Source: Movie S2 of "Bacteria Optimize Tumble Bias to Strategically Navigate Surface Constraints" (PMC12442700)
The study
The authors measure run-and-tumble behaviour of single E. coli cells held in dual optical traps, release each cell near a glass surface, and track its path to relate tumbling to motion near the surface.

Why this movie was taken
It illustrates how 3D paths are reconstructed from 2D bright-field video (no fluorescence). Unwanted background has been removed. The near-surface tracking strain was HCB1736 (ΔcheY) with inducible, constitutively active CheY; this cell's strain and tumble level are not stated. Left: image field, tracked cell circled in red. Upper right: enlarged cell with frame number. Lower right: reconstructed path, axes in µm; z is height, with z = 0 a cell touching and parallel to the surface. Height is calculated from the halo width in the defocused image; cells are nearly invisible in focus. Red path marks the period counted as surface residence (3 µm height criterion; colour explained only in Movie S3's legend). Recordings were at 25 frames per second; printed frames 1422–1490 span about 2.7 s. No scale bar on the images.

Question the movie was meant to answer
How do the cell's image, position and height above the surface change over time?

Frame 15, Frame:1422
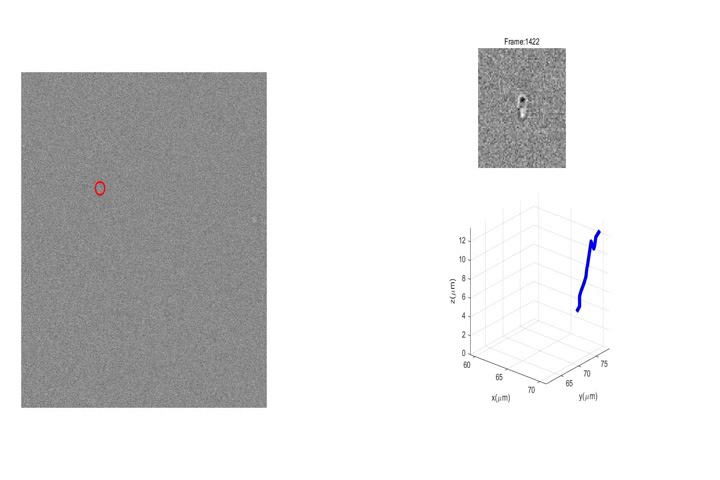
The system is a single E. coli cell, a rod about 1 µm wide and a few µm long, driven by several rotary flagellar motors. In E. coli generally, counterclockwise rotation bundles the helical filaments and pushes the cell forward in a run. Active CheY binding to the motor promotes clockwise rotation, which disrupts the bundle and reorients the cell in a tumble. Near glass, drag and hydrodynamic interactions tend to keep swimmers close to the wall and bend their paths into circles, and tumbles can change when they leave. In the tracking strain, inducible, constitutively active CheY sets tumbling without the usual sensory control. This cell's tumble level is unknown, and its flagella are not visible.

The cell is swimming down toward the glass: since tracking began at 1410 its height has fallen from about 12.5 to 4.4 µm, while it moved about 4 µm sideways on a steady heading. That is close to 20 µm/s overall, so this is a run. The short kink near 11 µm may be a reorientation or an error in the halo-based height. The body changes pose almost every frame, as expected if it wobbles against its bundle. It is now narrow, half dark and half bright, and barely stands out from the grain, as expected near focus, where a halo-based height is least certain. No section is yet marked as surface residence.

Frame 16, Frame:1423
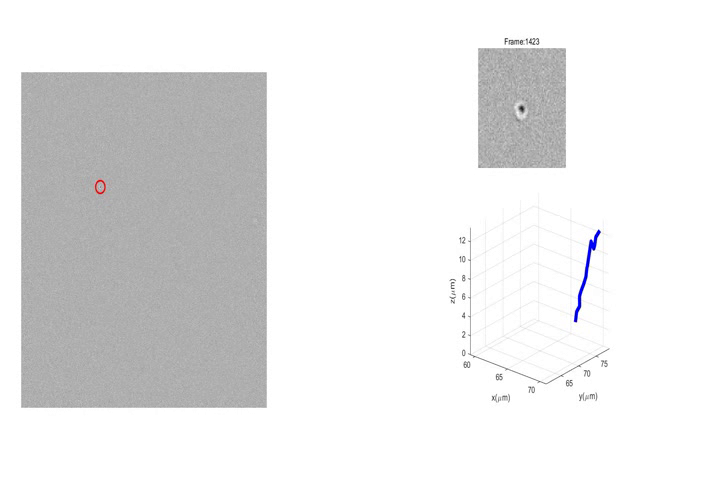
The cell is still diving toward the glass, falling about 0.8 µm in this 40 ms. Since 1414 its height has dropped at about 22 µm/s while it moved sideways at about 10 µm/s, so it descends steeply but not straight down. The combined speed, near 24 µm/s, matches the run speed of fast E. coli and is far too quick for sinking, so the flagellar bundle is probably still driving the cell.

The cell's image has changed from elongated and half bright to compact, with a dark centre inside a bright halo. The contrast change fits the cell passing through the focal plane as it descends. The shorter outline suggests the body has tipped more end-on, as its wobble or a steep dive would do. The path shows no sharp turn that would suggest a tumble, and no surface residence is marked yet.

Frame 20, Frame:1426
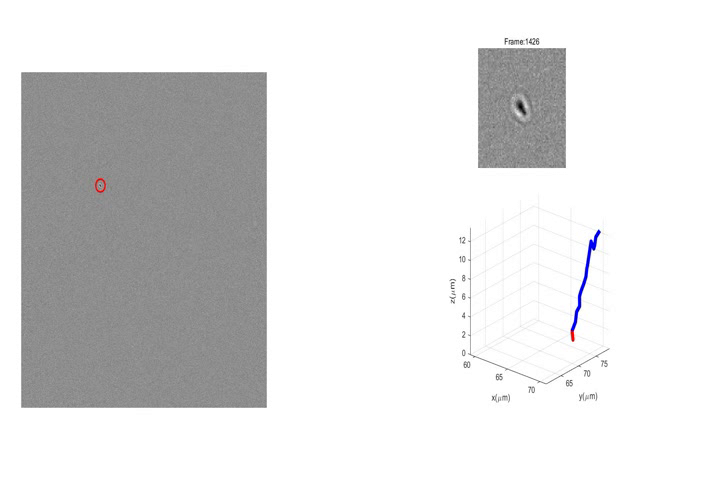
The cell has reached the near-surface layer and its dive has ended: the path is marked as surface residence from 1425. It dropped about 0.9 µm per frame until 1425, to somewhat under 2 µm, then hardly at all in the last 40 ms. Its sideways travel has not stopped. It covered about 1 µm over these 120 ms, about 8 µm/s, on nearly the same heading as during the dive. The wall has therefore probably taken away the downward part of the motion while the bundle keeps driving the cell along the glass. Contact itself is not resolved, and a height error could mimic a single flat step.

The body's image switches between frames, from compact to elongated, then leaning the other way and back. That supports the body wobble suggested earlier and weakens the idea of a lasting change to a steep tilt. Any rotation is undersampled at 25 frames per second.

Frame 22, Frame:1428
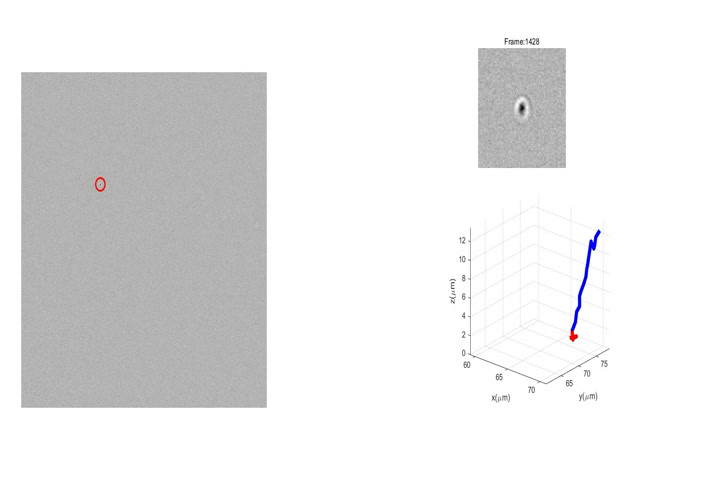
The cell is moving along just above the glass with no further descent. In these 80 ms it advances about 0.7 µm, roughly 8 µm/s, on the heading it kept during the dive. It shifts sideways at 1427 and back at 1428, which makes the obliquely viewed path look like a small knot. The loss of downward motion is now hard to dismiss as a single height error, but the cell has not halted.

The body is reorienting as it goes: its image turns from obliquely elongated, to broad and two-lobed across that axis, to compact and narrow. Brownian rotation would typically turn a cell by only a few degrees per frame, so real swings this large would need the motors. The bundle probably swings the body around the direction of travel, more widely if the cell is still tilted toward the wall. A brief tumble would also reorient it, but the unchanged heading argues against one. Defocus could contribute to the two lobes.

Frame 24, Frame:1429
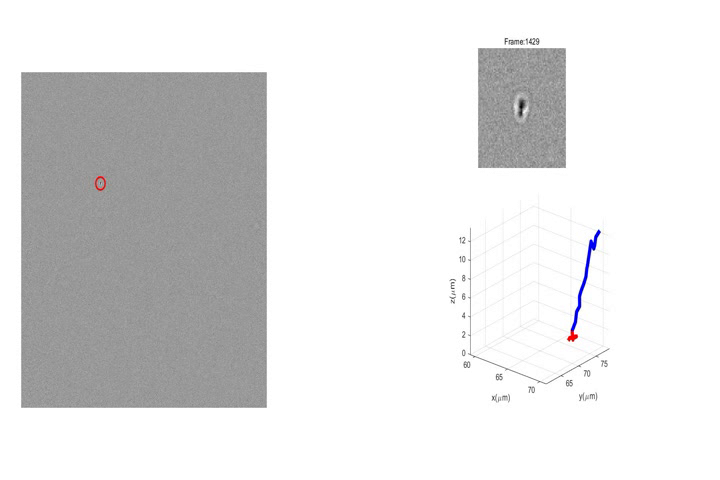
The cell keeps moving along just above the glass. It advances about 0.6 µm in this 40 ms, and about 1.3 µm since 1426, or 11 µm/s, on the same heading and with no clear height change. The wall has therefore turned a steep dive into slower swimming roughly parallel to the surface, at about half the dive's total speed.

The body's image has lengthened from a compact spot to a narrow rod with two dark parts end to end, roughly along the direction of travel. That could mean the cell is tipping from a tilted pose toward lying along the glass. In other swimming bacteria, contact forces and hydrodynamic torque at a wall turn the body parallel in this way. Because the image has lengthened and shortened repeatedly, this may equally be another phase of the wobble. If alignment is under way, the elongated shape should persist.

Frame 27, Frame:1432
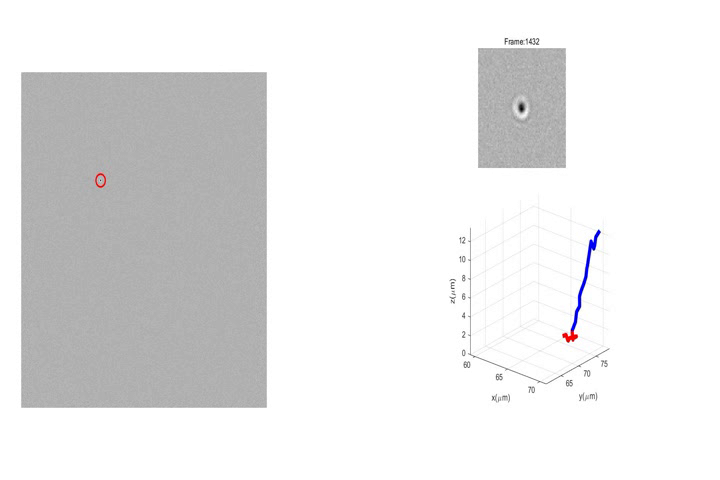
The cell is swimming along the glass at a good pace, though its body has not settled flat. Over these three frames (120 ms) it advances about 1.8 µm, or 15 µm/s, on the heading it has kept since the dive. That steadiness points to a working bundle. The reconstructed height rises by a little under 1 µm, to about 3 µm, which is only modestly outside the scatter between frames and need not mean the cell bounced off the wall.

The elongated shape did not persist, which weakens the idea of completed alignment. The body leaned to one side, then lay elongated with the opposite lean, then became compact with a dark centre and a broader halo, as expected if it pitched more end-on, perhaps with a slight rise. The leans fall on either side of the travel direction, so a motor-driven wobble during tilted swimming is plausible. An unchanged heading gives no sign of a tumble.

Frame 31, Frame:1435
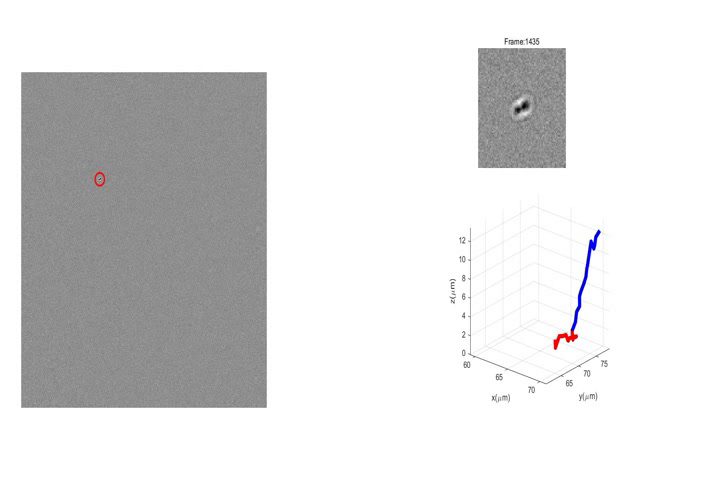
The cell continues along the glass, though more slowly in these 120 ms. It advances about 1.1 µm, or 9 µm/s, and its course bends slightly to one side. Its height drops by roughly a micrometre at 1434, then comes part of the way back at 1435. The drop could be the cell pushing nearer the wall, but one step partly reversed by the next may also be height error, since tilt changes the halo.

The body goes from compact to elongated, then leans one way and swings steeply to the opposite lean by 1435, now as two dark lobes. In other work, swimming E. coli bodies counter-rotate at about 23 ± 8 Hz (PMC12173490), so one frame can span most of a turn or more. A wobbling body pushed along the wall by its bundle therefore still fits. A filament briefly leaving the bundle could explain the slower pace and the wide swing, but the cell keeps travelling.

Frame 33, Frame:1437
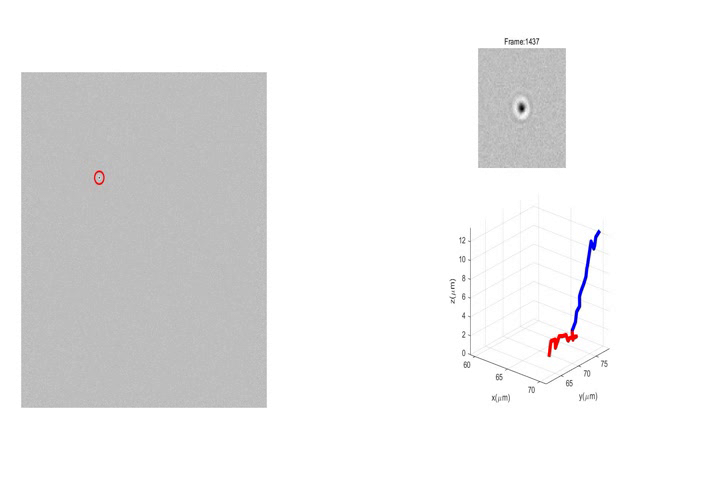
The cell is still swimming along the glass, turning its body as it goes. It advances about 1.1 µm in these 80 ms, roughly 13 µm/s. The body goes from a steep lean to an elongated pose with the opposite slight lean, then to a compact spot with one dark centre and a broad halo, as if swinging toward end-on.

The height changes little at 1436, then drops roughly 1.5 µm at 1437. That would be about 40 µm/s, faster than the free dive, and unlikely where wall drag should slow the cell. A rod standing end-on also cannot bring its centre as close to the glass as one lying flat, so tilt has probably biased the halo-based height. A smaller real approach remains possible.

The cell has now spent about half a second in the layer and has moved some 5 µm along it. A mean tumble lasts about 0.14 s in other E. coli work (PMC12173490) and would interrupt travel, so a wobbling run explains this better than a prolonged tumble.

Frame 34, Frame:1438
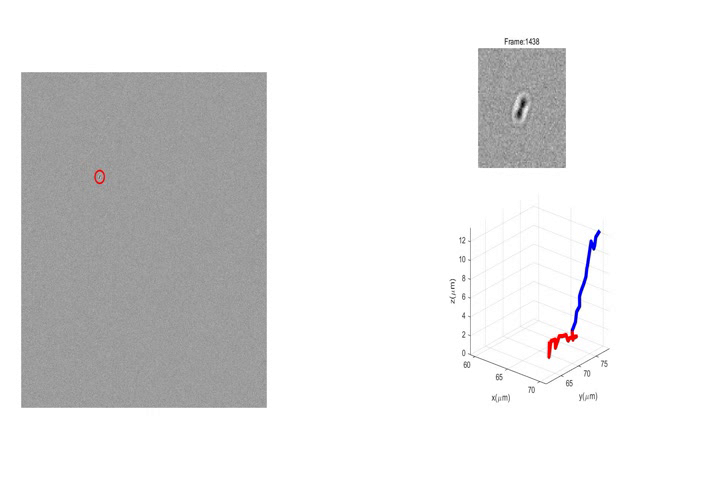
The cell has swung back from a nearly end-on pose toward lying along the glass, while it keeps moving. Within 40 ms its image goes from one compact dark centre to a narrow rod with two dark parts end to end. It also stands out less from the background grain, as expected when light no longer passes down the rod's long axis, or when the cell is closer to focus. This step is about half a micrometre, close to the tracking scatter, but since 1426 the cell has covered about 5.4 µm in 0.48 s, or 11 µm/s, on one general heading.

The reconstructed height stays at the bottom of the last drop, near 1 µm, although the pose changed. This weakens the view that tilt alone produced the drop: a purely tilt-driven error should have largely reversed. Some real approach is now more plausible, since a rod tipping flat can bring its centre closer to the wall, though the halo of each pose may still mislead.

Wall torque may be aligning the body, but similar elongation at 1429 did not last, so continued wobble is as likely.

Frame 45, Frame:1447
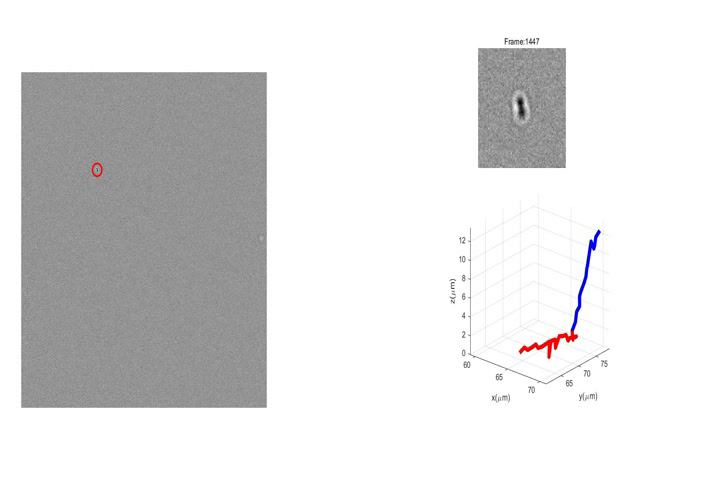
The cell goes on swimming along the glass, as it has since it arrived, and now slightly faster. Over 360 ms it advances about 5 µm, or 14 µm/s, with its course turned by about 20° from that of 1426–1438. Travel of more than 10 µm along the surface on one gently bending course implies a working flagellar bundle throughout. The pace is a little over half the total speed of the dive, probably because of wall drag and wobble.

The body stays elongated. It alternates between lying nearly upright in the image and leaning to one side, strongly at 1442 and 1444, so the wobble has not died away. Most of these leans lie close to the direction of travel, as expected if wall torque keeps the body roughly along the surface.

The deep dip at 1437–1438 has reversed by about 1440, and the height then stays near 2 µm with small zigzags. A real approach therefore got too much weight at 1438; height error now looks likelier. The arc is too short to judge circular swimming.

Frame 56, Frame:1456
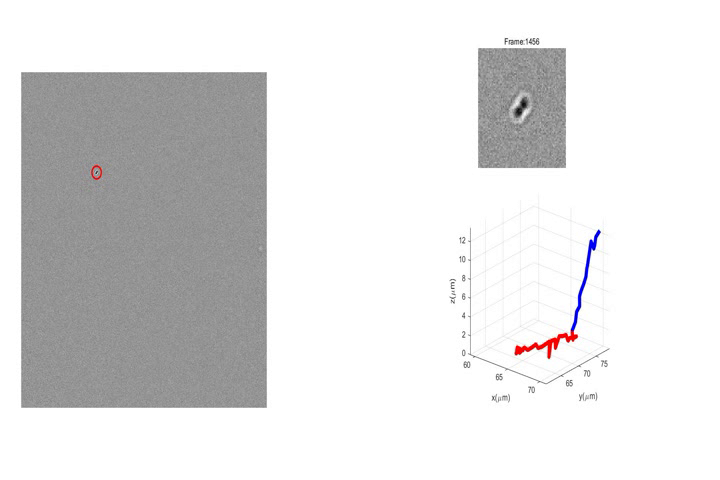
The cell's run along the glass ends at 1448 with an abrupt turn, probably a tumble, though it remains in the near-surface layer. Its sideways motion reverses within a frame or two of 1448. It then moves back only about 2 µm by 1456 and comes almost to rest from 1455. At its previous pace it would have covered about 5 µm in 360 ms. Height stays near 2 µm, with zigzags that are within likely error.

The body lies roughly along its heading through 1448, is crosswise with two lobes at 1449, upright again at 1450, and crosswise at 1451 and 1452. It swings to one lean at 1453 and to the opposite lean at 1454, which it still holds, steeper, at 1456. Losing progress and heading while turning this far suggests that one or more motors switched to clockwise and filaments left the bundle. The stop is longer than the mean E. coli tumble of about 0.14 s (PMC12173490), so a slow re-bundling or a second tumble may be involved. Brief sticking of a filament or the body to the glass is another possibility.

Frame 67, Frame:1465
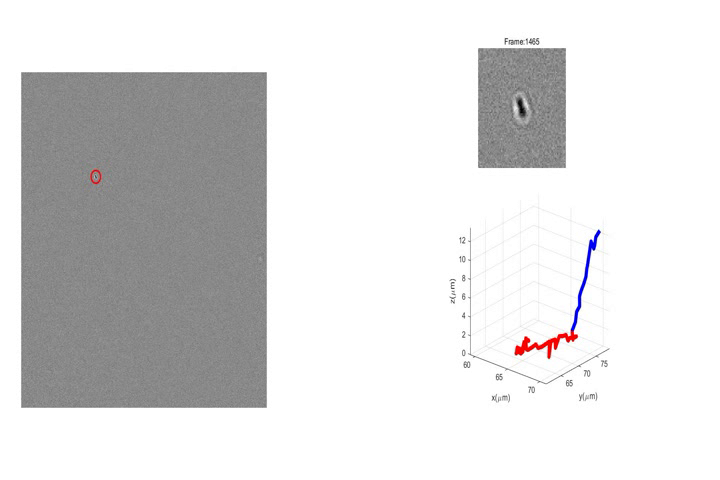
The cell has begun a new run along the glass on a very different heading, the outcome expected after a tumble. It barely moves until about 1459, then advances roughly 2.7 µm by 1465, about 11 µm/s, close to its pace before the turn. The new heading lies about 140° from the old one, back toward higher y. That exceeds the 57–68° mean tumble angles reported for E. coli (PMC12173490), though tumble angles vary widely. Sticking to the glass now looks less likely, though a brief attachment before release remains possible.

The body still swings from side to side, but its leans straddle the new direction of travel, as expected if it wobbles while a re-formed bundle pushes it. Because the turn is within about 40° of a straight reversal, the bundle may instead have re-formed at the opposite pole, letting the cell back out without turning round, as jammed E. coli do (PMC7326100). The poles cannot be told apart here.

Height shows no clear change, and the cell remains in the surface layer.

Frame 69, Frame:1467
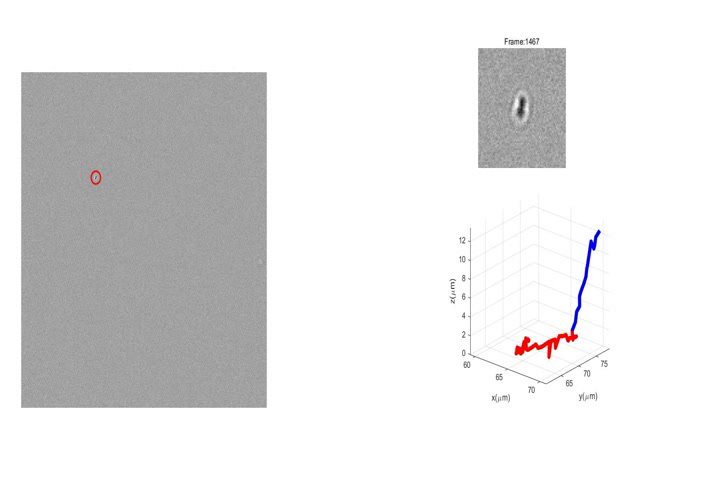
The cell has slowed while its body keeps turning, but it has not clearly stopped. Over these 80 ms it shifts by about 0.4 µm on the same heading, whereas the 11 µm/s of the preceding frames would have carried it nearly 1 µm. The shortfall is close to the tracking error, so a brief slowing is likelier than a real stop.

The body swings progressively from one lean, through nearly upright, to the opposite lean, ending as a rod with two dark parts. That is roughly 30–40° in two frames, probably more than Brownian rotation alone, so motors are likely still turning the cell. A wobble driven by a working bundle fits, as does a second tumble or incomplete re-bundling. Resumed travel on the same heading would favour wobble; a new heading would favour a tumble. Height shows no clear change, and the cell remains in the surface layer.

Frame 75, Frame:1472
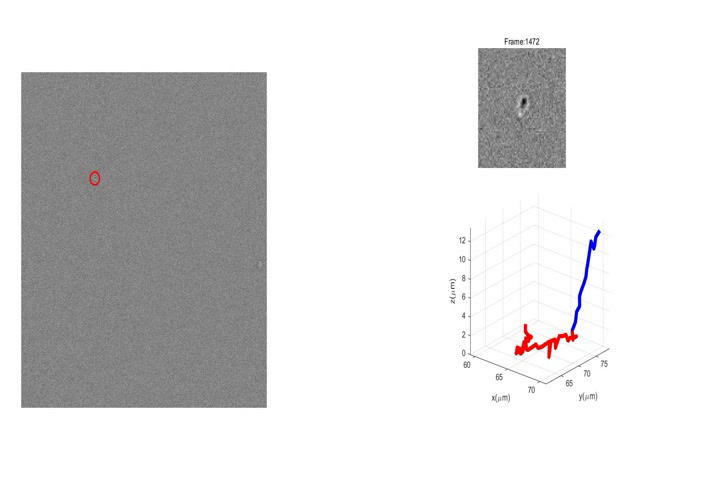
The cell is still moving slowly along the glass and, at the end of this interval, starts to rise out of the surface plane. It advances about 1 µm in these 200 ms, roughly 5 µm/s and half the pace seen before 1465, on much the same general heading. The run that began at 1459 has therefore slowed rather than ended.

The body flips to one lean at 1468, then swings steadily the other way through 1471, by roughly 60° in 120 ms. Slow travel during such a swing could mean that a filament has left the bundle, or that a wobbling cell is pushing against wall drag. At 1472 the image is faint and short, with one dark pole and one bright, as expected if the poles lie at different depths, so the body is probably pitched out of the plane.

Height rises by a little over 1 µm, almost all of it in the last two steps. This could begin a departure, but the cell is now close to focus, where the halo gives a poor height, and it is still counted as surface-resident.

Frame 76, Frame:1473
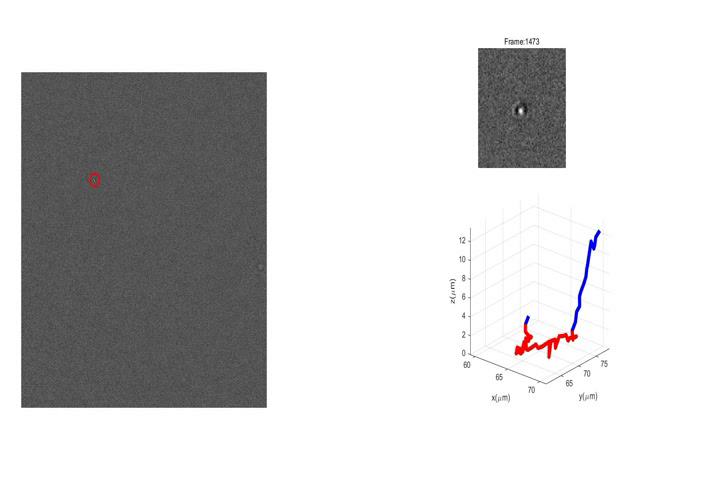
The cell has just left the surface layer as the authors count it, after about 1.9 s: its newest path segment is no longer marked as surface residence. It rises about 0.7 µm in this 40 ms, continuing the climb that began after 1470. It also moves about 1 µm sideways, on the heading it has kept since about 1459. Carrying on in the same direction while rising suggests that the cell pitched upward and let its existing bundle drive it off the wall. A short tumble that happened to keep the sideways heading cannot be excluded.

The body goes from a short, tilted rod with unlike poles to a compact, round spot, as expected if it swung on toward end-on. The spot's centre is now bright rather than dark, the reverse of what happened during the dive, so the cell is probably passing up through focus. That supports a real rise, but it also makes the height least certain just as the cell crosses the 3 µm criterion. Steady ascent over the next frames would support escape; a fall back would suggest tilt error.

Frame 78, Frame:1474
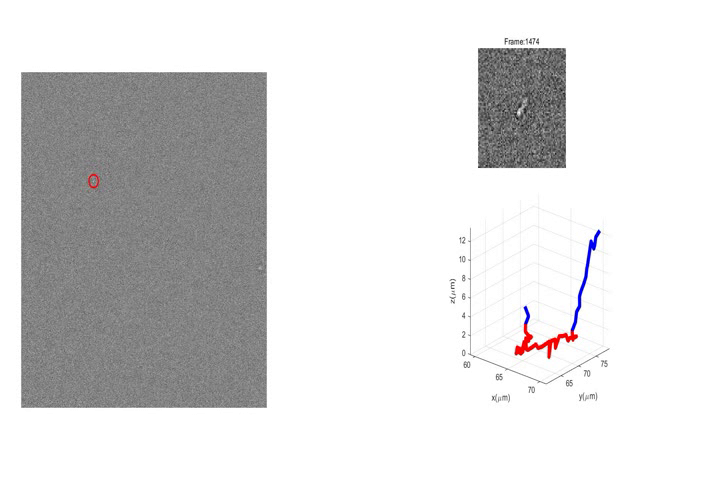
The cell is still climbing away from the glass, so this looks increasingly like real escape. It gains roughly another 0.6 µm in 40 ms, a further upward step in a row, putting it about 1.3 µm above the 3 µm criterion. It also moves about 1.2 µm sideways, again on the heading of its last run along the glass. Motion this fast in a consistent direction is too quick for diffusion, so a bundle is driving the cell, and it is leaving at a slant rather than straight up.

The body has swung out of its near end-on pose: the round spot has become a faint, slanted rod with two bright parts. A rod tilted this far fits a slanted climb, with wobble swinging the body around its path. The cell now barely stands out from the grain, as expected near focus, which makes this halo-based height less certain. Further steady ascent on one heading would favour a continuing run over an unfinished tumble.

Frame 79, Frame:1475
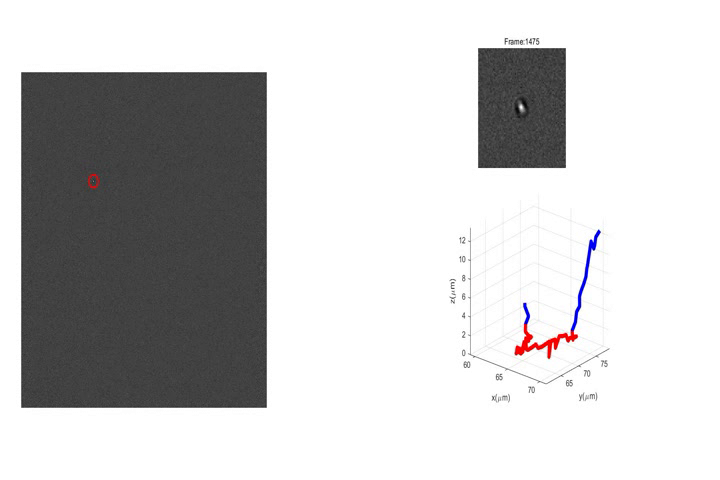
The cell is still edging away from the glass, but more slowly in this single step. It rises only about 0.3–0.5 µm in 40 ms, with almost no sideways shift, after moving more than a micrometre in the step before. The tracked position scatters by about 0.2–0.3 µm per frame, so one short step says little about thrust. Since 1472 the cell has gained about 1.6 µm in height and 2 µm sideways in 120 ms, which favours escape under power.

The body has gone from a faint, slanted rod to a compact oval with one bright centre and dark flanks, so it has probably pitched toward end-on again. Alternating poses from 1473 to 1475 fit a wobble around a slanted upward heading. The cell again stands out strongly, now bright-centred, so it has moved through focus to the far side. The dive showed the same order in reverse: bright-centred at 1421, nearly invisible at 1422 and dark-centred at 1423, at heights between about 5 and 3.6 µm.

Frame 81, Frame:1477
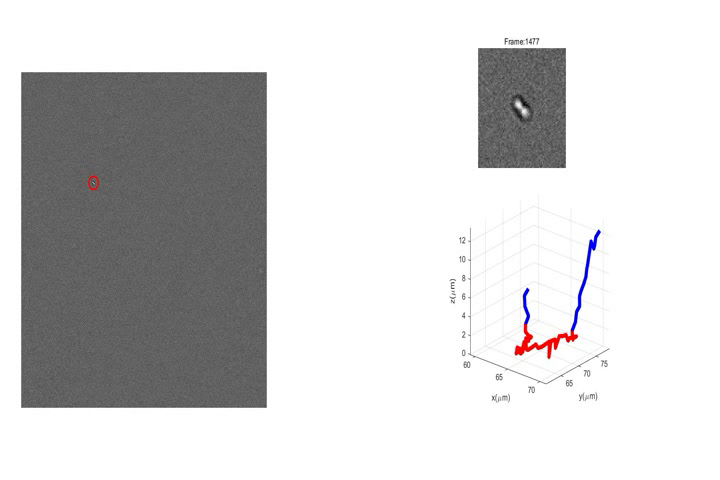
The cell is most likely in a real run away from the glass: it climbs about 1.4 µm in these 80 ms and moves about 1 µm sideways. Since 1472 it has gained roughly 3 µm of height in 200 ms, averaging near 15 µm/s, plus about 3 µm sideways. Diffusion would typically move such a cell well under 1 µm in that time, so a working bundle is pushing it along a slanted path. The slower step at 1475 therefore looks more like tracking error or wobble than faltering thrust.

The body goes from a compact oval to a rod leaning one way at 1476, then to a two-lobed rod leaning the opposite way at 1477. Opposite leans around a steadily rising path favour a wobbling body driven by a bundle over an unfinished tumble, although a rotation this fast is undersampled. The halo-based height remains uncertain, but several upward steps in a row are hard to explain by tilt error alone.

